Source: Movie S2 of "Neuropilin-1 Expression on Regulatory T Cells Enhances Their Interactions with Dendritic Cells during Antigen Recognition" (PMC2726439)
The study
The authors co-culture mouse T cells with immature dendritic cells (iDCs) and use time-lapse video microscopy to compare how regulatory T (Treg) cells and naive helper T (Th) cells interact with iDCs.

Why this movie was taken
It is the Treg example of the basic, untreated comparison; a companion movie shows Th cells. Freshly isolated CD4+CD25+ (Treg) cells were mixed with bone-marrow-derived iDCs on chambered coverslips at 37°C, with no blocking antibody named in the caption and no added antigen described for this comparison. There is one grey-scale panel of differential interference contrast (DIC) images, with no fluorescent marker. The two cell types are told apart by size and morphology only; freshly isolated T cells are generally the smaller, rounder cells. Imaging began after about 5 min, one image every 10 s for 20 min (120 frames; playback 60-fold accelerated), with a 40x objective. The view is a crop of a 6.6-fold larger analysed field. No scale bar or clock is visible in the frames supplied.

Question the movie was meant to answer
How do Treg cells and iDCs behave towards each other over time, and how long does any contact last?

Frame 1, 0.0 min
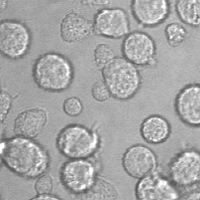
This co-culture sets regulatory T cells beside the antigen-presenting cells they are thought to restrain. Immature dendritic cells (iDCs) sample their surroundings with ruffles and thin membrane veils and show peptide-MHC to T cells. A T cell normally crawls over a dendritic cell, held by adhesion pairs such as LFA-1 and ICAM-1, and stays if its receptor or other surface molecules give a strong enough signal. In other work, Tregs dampen dendritic cells partly through contact, for example by CTLA-4 binding CD80/CD86. With no antigen added, the experiment asks how long Tregs stay on iDCs without a deliberate foreign stimulus.

About five minutes after mixing, some pairing has probably already begun. Two small, smooth, rounded cells, probably Tregs, abut one large granular iDC near the centre, and another lies between two large cells at the lower left. A further small cell remains free and round, as expected of an unpolarised lymphocyte. Several iDCs carry fine projections or ruffled edges, so their membranes are probably active, while others are smooth and round, perhaps not yet spread. Intermediate-sized cells cannot be assigned confidently without a marker. A single frame cannot separate true adhesion from chance settling; persistence through movement will test that.

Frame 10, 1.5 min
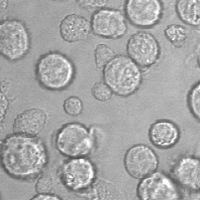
The two probable Tregs stay on the central iDC while that iDC rounds up, but this is still weak evidence for adhesion: the iDC has shifted only a small fraction of a small-cell diameter, and the unpaired small cell, with nothing to hold, also stays in place. From about 1 min the upper Treg turns from rounded to wedge-shaped, its broad side lying along the iDC. This suggests actin-driven polarisation and spreading on the contact, probably supported by integrins, though DIC cannot show whether a synapse is forming. The lower one stays round on the same iDC, so remaining there does not require an obvious shape change.

The iDCs are actively probing. One of the stacked pair in the lower half keeps reshaping a thin veil at its free side, and a neighbour at the lower right raises projections that shrink within about half a minute, consistent with rapid actin turnover. Meanwhile the smooth, round intermediate-sized cell and the large one at the right edge shift without visible protrusions, probably loosely attached and drifting.

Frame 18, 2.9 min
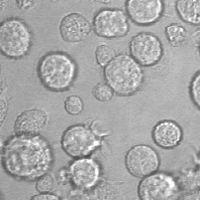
The two probable Tregs stay attached to the central iDC, so these contacts now span almost three minutes without added antigen. The upper Treg draws in from its broad wedge to a compact oval, still touching the iDC at a narrower lower end. Its earlier spreading was therefore reversible: its cortex is probably being remodelled while adhesion holds, rather than settling into a steadily widening synapse. The lower Treg stays round and attached, and the free small cell gains no partner.

Both stacked iDCs are probing, on opposite sides. The veil of the upper one fades by about 2 min, then thin, curved and branching processes extend from the same side, clearest from 2.7 min. The lower one meanwhile raises granular ruffles from about 2 min on the side facing the large lower-left iDC. Such quick replacement suggests local actin disassembly and regrowth at active edges. Both cells shift toward the upper one's free side, further than most neighbours; traction is possible, but passive drift may contribute. None of these processes reaches an identifiable T cell, so this probing has not yet made a new pair.

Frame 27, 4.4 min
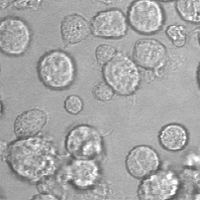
The two probable Tregs keep their hold on the central iDC, now for about 4.4 minutes without added antigen, while that iDC changes shape beneath them. The upper Treg broadens again into a wedge from about 3.4 min, its wide side against the iDC. Spreading, withdrawal and respreading suggest repeated actin remodelling on a maintained contact, perhaps probing the iDC surface. The lower Treg stays round and attached, and the free small cell remains unpaired.

The iDCs become more active. The central one elongates, with fine projections at its lower edge. Its upper-right neighbour raises a looping veil by 3.4 min, folds it, then looks flatter, probably spreading. The upper stacked iDC withdraws most of its branched processes, leaving a thin strand and a bright fold over its body; ruffle folding can precede macropinocytosis, but no vesicle is resolved. The large lower-left iDC spreads toward the stacked pair, sending out a thin process by 4.4 min; its ruffled margin partly obscures the small cell below, so that contact is uncertain.

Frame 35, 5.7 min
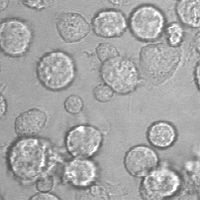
The iDC beside the central one switches from ruffling to spreading. Its looping veil is gone by about 4.9 min, then a thin sheet advances, fastest after 5 min, until the cell is broad and faint with a smooth outer margin. This suggests that actin-driven lamellipodia are gripping the glass, probably through integrins, giving the cell more surface for probing.

The central iDC instead rounds up again, yet both probable Tregs stay on it, now for about 5.7 minutes. The upper one keeps remodelling along the contact while the lower stays round, so adhesion survives the iDC's own shape changes.

The lower-left iDC draws its body in while keeping a ruffled edge toward the stacked pair. The small cell beneath it is clear again and still touching, making sustained contact likely. The upper stacked iDC extends a looped process, then a short one on top, and largely withdraws both. The smooth intermediate-sized cell moves toward its neighbours without protrusions, as drift would predict.

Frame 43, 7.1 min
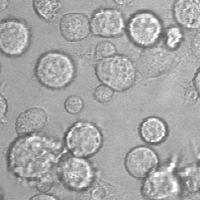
The iDCs are now probing beyond their own margins, and one reaches toward the unpaired small cell. From about 5.9 min the upper stacked iDC raises a process to the edge of this cell, hooks it over by 6.4 min, then withdraws it by 7.1 min. The small cell neither moves nor changes shape, so even if they touched, no lasting adhesion followed. Proximity alone is apparently not enough; perhaps the brief touch engaged too few adhesion molecules.

Both probable Tregs remain on the central iDC, now for about 7.1 minutes, the upper one becoming rounder without letting go. Thin strands beside it form a small veil and thin again, but their cell of origin is unclear.

The neighbouring iDC flattens further into a very faint sheet. The lower-left iDC pushes its ruffles to the stacked pair, apparently touching it, and again partly hides its small partner. At the lower right, a broad fold gives way to spiky ruffles within a minute, suggesting rapid actin turnover.

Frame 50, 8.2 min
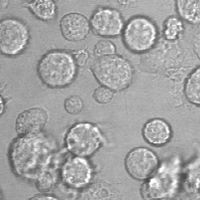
The dendritic cells keep searching while the Tregs hold still. The thin strands beside the upper Treg gather into a loop by 7.7 min, then a compact ruffle on the large round iDC to its left. That iDC is therefore their likely source, and an apparently smooth, round cell can still probe. The ruffle draws away from the upper Treg without dislodging it.

Both probable Tregs remain on the central iDC, now for about 8.2 minutes, as it broadens and pulls one shoulder into a point. A bright fold lies on the upper Treg at about 7.2–7.6 min and then fades, probably a brief ruffle of the Treg or of iDC membrane over it; the Treg ends flat-based against the iDC. The small free cell stays round and alone.

The iDC at the right edge moves inward as a lacy veil changes between it and the flattened iDC. If that veil is its own, my earlier reading of passive drift needs softening. The upper stacked iDC now protrudes on the side away from the free cell, while the lower-right iDC folds into a broad sheet and then tall ruffles, suggesting actin activity that shifts around the cell edge rather than homing on T cells.

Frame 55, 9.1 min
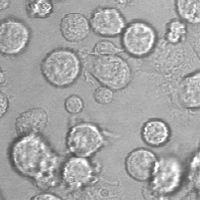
The upper Treg changes from a compact dome into a low, pointed shape by 9.1 min, still attached to the central iDC after about 9.1 minutes. One tip reaches toward the round iDC at its upper right, which has shifted closer, so the Treg may be starting to touch a second iDC without leaving the first. The tip joins a thin line along the existing contact, however, so it could instead be an iDC membrane fold lying across the Treg. The lower Treg stays round and attached, and the free small cell stays alone.

The large iDC to the left moves toward this cluster. Its ruffle collapses by 8.6 min, then faint strands and folds fill the gap to the central iDC, so the two are probably in membrane contact.

The lower stacked iDC, which ruffled earlier toward the lower-left iDC, now raises short ruffles on its opposite side, while its partner's processes keep turning over. The lower-right iDC draws its tall ruffles into a compact body, ending with a sharp fold against its smooth neighbour. The right-edge iDC develops a thin margin, supporting active spreading over passive drift.

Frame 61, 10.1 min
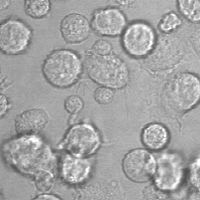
The upper stacked iDC renews its probing of the unpaired small cell. A blurred strand hangs between them for most of the interval, then by 10.1 min a distinct process overlaps the small cell's near edge. This is a second approach after the failed one near 6 min, so local membrane activity can repeatedly create chances to adhere. The small cell stays round and in place, and overlap alone does not prove binding.

The central iDC, broader and fainter and probably flattening, completes a shift that began near 6 min: its body has moved by over half a small-cell diameter past the nearly stationary lower Treg, which now lies beneath it rather than at its lower-left edge. No gap opens, so this contact has survived relative movement, better evidence for adhesion than persistence alone. The upper Treg loses its pointed tip by 9.2 min and rounds up by about 9.7 min, so my suggested second contact was at most fleeting. Both probable Tregs still hold this iDC after 10.1 minutes.

The lower-left iDC spreads and clears its ruffles from its small partner, which remains attached beneath a curved membrane fold. The right-edge iDC advances behind a broad thin margin, leaving a tapered end with a fine strand, probably a retraction fibre; this favours active crawling.

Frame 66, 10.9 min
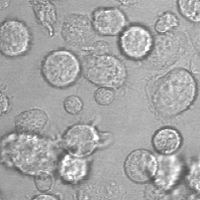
The second approach to the unpaired small cell also fails: the upper stacked iDC withdraws its process by about 10.4 min, leaving that cell round and in place. The iDC then builds a forked veil on its opposite side, so its actin activity probably shifts around the edge rather than tracking a T cell.

Another iDC spreads beside the upper Treg, losing its crisp rim from about 10.6 min as it probably flattens onto the glass. By 10.9 min thin folds reach the Treg, which looks lower and fainter; it may be flattening or partly covered by iDC membrane. It still meets the central iDC, as does the rounded lower Treg, so both contacts approach 11 minutes. The lower-left small cell also stays attached, now clear of folds.

At the upper left, a rounded cell, probably an iDC, elongates and extends a tapered process within 40 s. The right-edge iDC loses its tail fibre and keeps advancing behind a ruffled margin, consistent with crawling.

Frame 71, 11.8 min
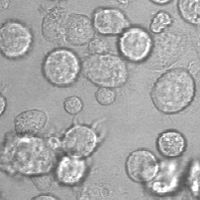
The upper stacked iDC probes the unpaired small cell a third time: a thin process reaches its near edge by about 11.3 min, and a fainter strand still spans the gap at 11.8 min. The small cell stays round and in place, so stable adhesion is still not evident. Meanwhile the forked veil collapses into spikes, and a small ring-like fold forms toward the lower-left iDC, perhaps a curling ruffle or macropinocytic cup.

The upper-left cell pulls in its tapered process and flattens against its neighbour within about 30 s, fitting rapid iDC spreading. That neighbour, which had lost its crisp rim and seemed to flatten, regains a clear outline between about 11.4 and 11.8 min, so its own flattening lasted only about a minute. The right-edge iDC loses its ruffled margin by about 11.3 min and becomes smooth, so its crawling probably pauses.

The upper Treg regains a domed outline by 11.3 min, making its low shape reversible or partly due to overlying folds. Both probable Tregs remain on the central iDC after about 11.8 minutes. The lower-left small cell fades but still touches its iDC; flattening or a change in height could explain this.

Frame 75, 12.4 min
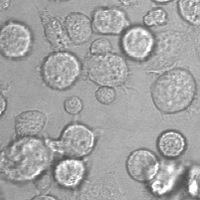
The upper stacked iDC shifts its membrane activity from its free side toward its neighbour. The spikes on the free side shrink to a faint remnant by about 12.1 min, while the ring-like fold loses its opening and stretches into a bright ruffle that appears to bridge to the lower-left iDC. That favours a curling ruffle over a macropinocytic cup, although a brief cup is not excluded. A faint strand still points at the unpaired small cell, which stays round and in place, so the third approach has also brought no evident stable adhesion.

The upper-left iDC narrows again into a spindle with a frayed tip by 12.4 min, so its flattening was a passing phase of shape change, probably driven by actomyosin.

The upper Treg stays low and faint until about 12.3 min, then regains a crisp dome. Both probable Tregs remain on the central iDC after 12.4 minutes, even as that iDC rounds slightly and puts out fine projections beside the lower one. The lower-left small cell also stays in contact.

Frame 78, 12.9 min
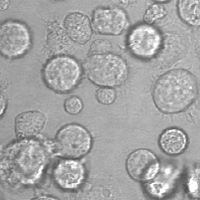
The upper Treg flattens again on the central iDC: its crisp dome fades step by step from 12.4 min to a low, barely outlined shape, its broad base still on the iDC. Repeated flattening and doming without release fits reversible cortical remodelling on a held contact, though a change in height could add to the fading. The round iDC beside it moves away, leaving a short spike on its near side, perhaps a retracting process; the Treg does not follow. The lower Treg stays round and attached, so both contacts near 13 minutes, while the iDC's fine projections shorten.

The upper stacked iDC shifts toward the lower-left iDC as their connecting ruffle shortens, so membrane contact, perhaps with pulling, is more likely. Its strand toward the unpaired small cell disappears, so the third probe ends without adhesion. The lower-left iDC rounds its body and spreads ruffles outward; its small partner fades from view, leaving that contact uncertain.

The upper-left iDC turns from spindle to a faint granular sheet within about 30 s, flattening again.

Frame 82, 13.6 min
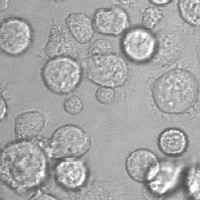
The central iDC probably reorganises its cytoplasm or surface beneath the upper Treg while the contact holds. Its smooth upper border becomes granular from about 13.3 min, and by 13.6 min dark-edged granules or folds lie across the Treg's base. They could be vesicles near the contact or iDC membrane overlapping the Treg; DIC cannot show whether anything is being delivered there. The Treg stays low and faint, the lower one stays round, and both contacts now span about 13.6 minutes. The round iDC beside them loses its spike and drifts back toward the upper Treg, but no new attachment is clear.

The upper stacked iDC stretches toward the lower-left iDC, tapering into their shared ruffle by 13.3 min, which strengthens the case for pulling through membrane contact. A thin veil then trails on its free side. The lower-left iDC clears its outer ruffles and broadens, but its small partner remains unresolved. The unpaired small cell stays round, while the upper-left iDC gathers from a sheet into a frayed spindle again.

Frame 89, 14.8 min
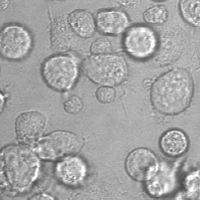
The upper Treg passes through another cycle of surface remodelling while holding the central iDC. The dark-edged granules at its base disperse by about 13.9 min, its dome sharpens by 14.1 min, and a bright fold crosses it at 14.5–14.6 min, then fades. The brevity favours transient membrane folding, of the Treg or an overlying iDC, over a lasting cluster of vesicles at the contact. The lower Treg stays round, and both contacts now span about 14.8 minutes. By then a fine strand joins the central iDC's upper border to the round iDC beside it, probably a new membrane bridge.

A different iDC now probes the unpaired small cell: the large left one becomes angular and bridges to it with a short process at about 14.1–14.3 min, draws this back at 14.5–14.6 min, then reaches the cell's edge again by 14.8 min, with no adhesion response yet. The upper stacked iDC instead elongates into its junction with the lower-left iDC, which also narrows, consistent with actomyosin tension through a held contact. The upper-left iDC spreads again, with a straight margin and a long spike.

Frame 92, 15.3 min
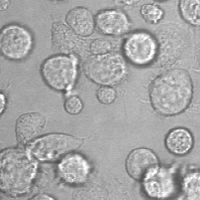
The upper Treg is probably being reached by a second dendritic cell while it stays on the first. The upper-left iDC withdraws its long spike, and its granular sheet spreads toward the Treg. At 15.1 min the Treg's dome almost disappears into similar texture, then returns by 15.3 min as a low oval still on the central iDC. Overlap by this sheet could explain some of the fading I attributed to the Treg's own flattening. The lower Treg stays round, so both contacts now span about 15.3 minutes.

The round iDC moves down against the central iDC's shoulder as the strand between them is lost from view, consistent with a shortening tether, although drift is possible. The large left iDC keeps its process at the unpaired small cell for the whole half minute, its base brightening into a thicker ruffle; the small cell stays round, so adhesion remains unproven.

The upper stacked iDC pushes further into the lower-left junction and tapers behind to a fine trailing fibre, suggesting polarised crawling as well as tension.

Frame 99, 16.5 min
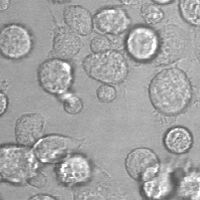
A dendritic cell's probe of the unpaired small cell now becomes a sustained contact. The large left iDC thickens its process from about 15.5 min, overlaps the small cell's edge from about 15.6 min, and by 16.5 min lays a folded ruffle over its near side, even as the iDC's body rounds up. It has been at this cell for about two minutes since its first touch, longer than any of the stacked iDC's approaches, so early adhesion is plausible. The small cell has not moved or clearly spread, so the iDC appears to be the active partner.

The upper Treg regains a sharp dome by 15.8 min, then rounds on a narrower base as the upper-left iDC's sheet gathers away from it, which supports overlap as part of the earlier fading. Both Tregs still hold the central iDC after about 16.5 minutes. The round iDC moves back off that iDC's shoulder, with strands stretching behind it, so its approach was reversible.

As the lower-left iDC draws in, a small faint cell reappears at its edge, probably its earlier partner, previously hidden.

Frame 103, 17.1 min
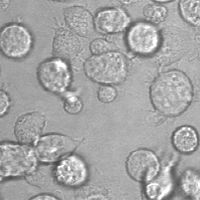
The large left iDC keeps its hold on the formerly unpaired small cell, now after more than two minutes. Its ruffle narrows to a bright neck by 16.6 min, then broadens into a cap over the small cell by 17.1 min, while the iDC's body tapers toward the junction. This favours adhesion under some tension over casual overlap, and the small cell, still round, remains the passive partner.

The upper Treg keeps a rounded body but gains a tapered extension along the central iDC from about 16.6 min. This could be a polarised lymphocyte with a trailing uropod, or an iDC veil meeting it; a small loop also forms between it and the iDC above. Both Tregs stay on the central iDC after about 17.1 minutes.

The faint object at the lower-left iDC flattens into a thin, pointed sheet, so it may be an iDC lamella rather than the small partner I suggested. The lower-right iDC draws its ruffles into a tall, tapered process.

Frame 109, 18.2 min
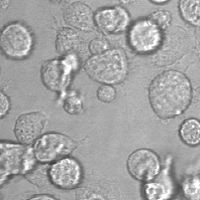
The large left iDC extends its hold from one side of the small cell to much of its surface. The cap thins to a bright neck by 17.5 min while a veil lifts beside it, then curves around the cell's far side at 17.6 min; by 18.2 min the cell looks rough and partly covered. This contact now exceeds three minutes, and wrapping by iDC membrane is the likeliest reading, although ruffling by the small cell itself is possible. The same iDC raises a tall ruffle on its opposite side from 17.5 min, so its protrusive activity is not confined to the contact.

The upper Treg's tapered extension disappears within about 20 s and the cell rounds again, which weakens the uropod idea. Both Tregs stay on the central iDC after about 18.2 minutes, even as it becomes triangular and spreads a thin margin on its far side. The round iDC's strand to it is lost by 17.5 min, probably a released or retracted tether.

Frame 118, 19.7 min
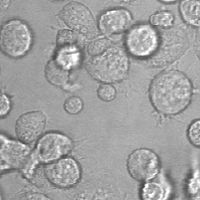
The large left iDC lets the small cell go, ending a contact of four to five minutes since its first touch. Its covering membrane thins and draws back between 18.5 and 18.8 min, and by 19.2 min the small cell lies clear of it, smooth, round and essentially unmoved. The roughness I described was therefore probably overlying iDC membrane, and the wrapping was reversible. Adhesion, if it formed, stayed weak. Meanwhile the same iDC builds its opposite ruffle into a thick, rounded mass, suggesting a shift in actin activity.

Both probable Tregs remain on the central iDC for the whole 19.7 minutes, the lower one round throughout. The upper one flattens into a broad-based shape as membrane strands, probably from neighbouring iDCs, gather around its free side, while the central iDC becomes faint and granular, consistent with spreading.

Without added antigen, contacts here thus range from fleeting touches to pairs outlasting the recording. Identity by size is provisional, and persistence alone does not mark a Treg: in the companion Th movie too, a small cell lies against one iDC for the whole recording. Treg specificity would need contact times counted over many pairs.

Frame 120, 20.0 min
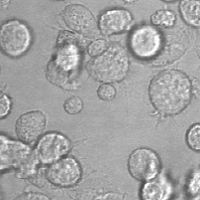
The upper Treg contracts from its broad-based shape to a compact, sharply outlined oval within about 20 s, yet keeps its base on the central iDC. The membrane strands over its free side vanish by 19.8 min as it rounds, so some of that breadth was probably overlying iDC membrane, with cortical remodelling a possible contributor. The lower Treg stays round and attached, so both contacts last to the end of the 20-minute recording. The central iDC remains faint and granular, consistent with a spread cell.

Neighbouring iDC contacts keep turning over. The bright round iDC moves off the central iDC's shoulder across the flattened iDC, and the strand linking that flattened cell to the right-edge iDC is lost by 20.0 min. The large left iDC fills out a sheet on its side nearest the released small cell, but a gap remains and that cell stays round. Lasting contact is not peculiar to the small cells, however: a smooth intermediate cell still lies against the lower-right iDC, and a granular oval cell against the lower-left one, as both did at the start. The Treg contacts therefore persist amid changing iDC membranes, but in a culture where several neighbours stay together; their signalling and full duration remain unknown.

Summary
This co-culture shows small, smooth cells, probably Tregs, staying on immature dendritic cells (iDCs) that keep reshaping their membranes. Two sit on one central iDC at 0.0 min and remain there at 20.0 min. The upper one repeatedly flattens and rounds, although overlying iDC membrane explains part of this; the lower one stays round. The central iDC shifts by nearly one small-cell diameter, mostly between about 6 and 12 min, and spreads without losing either, which favours adhesion, probably through integrins such as LFA-1.

The iDCs do most of the visible searching. They ruffle, extend veils, spread and round up within tens of seconds, as expected of rapid actin turnover. A neighbouring iDC flattens at about 5–7 min, and another crawls inward at 9–11 min. One iDC probes an unpaired small cell three times, at about 6, 9–10.3 and 11.1–12.6 min, without holding it. A second iDC first touches that cell at about 14.1–14.3 min, stays on it from 14.8 min and partly covers it, then releases it by 19.2 min. The small cell barely moves throughout.

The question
The movie answers partly. Two probable Tregs stay on one iDC for the full 20 min without added antigen, as the frames at 0.0, 7.1, 11.8, 15.3 and 20.0 min show. Since pairing preceded imaging and outlasted it, 20 min is a minimum. Other encounters are brief: approaches of up to about 1.5 min by one iDC, and one contact of four to five minutes by another. A third contact, at the lower left, is held for at least about 12 min, then becomes unresolvable.

Persistence alone is weak evidence here. The unpaired small cell stays put with no lasting partner, and two pairs made with larger cells (a smooth cell on the lower-right iDC, a granular oval cell on the lower-left one) also last the whole movie. In the companion Th movie a small cell lies against one iDC from start to end. Long contacts are therefore possible, but neither universal nor shown to be peculiar to Tregs. With few pairs and identity judged by size, typical duration, Treg specificity and suppression remain untested.

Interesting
The central iDC moves toward the upper left over the movie, so the lower Treg, which shifts only about a third as far, ends beneath it rather than at its lower left. The contact may slide, or the iDC may roll over a nearly stationary Treg. The relocation is clear; the mechanism is uncertain. Surface-bead tracking with LFA-1 blockade would test it.

The large left iDC partly covers a small cell, then frees it apparently intact. This could be weak adhesion, membrane nibbling (trogocytosis) or aborted engulfment, perhaps restrained by CD47–SIRPα. Coverage and release are fairly secure; the cause is a guess. Membrane dyes, viability and lineage markers, and CD47 blockade would separate these.

Two Tregs on the same iDC behave differently, one changing shape and one staying round. They may differ in activation or signalling, or only in neighbouring membrane cover; confidence is low. Imaging Foxp3 reporter, F-actin and calcium in three dimensions would show which.

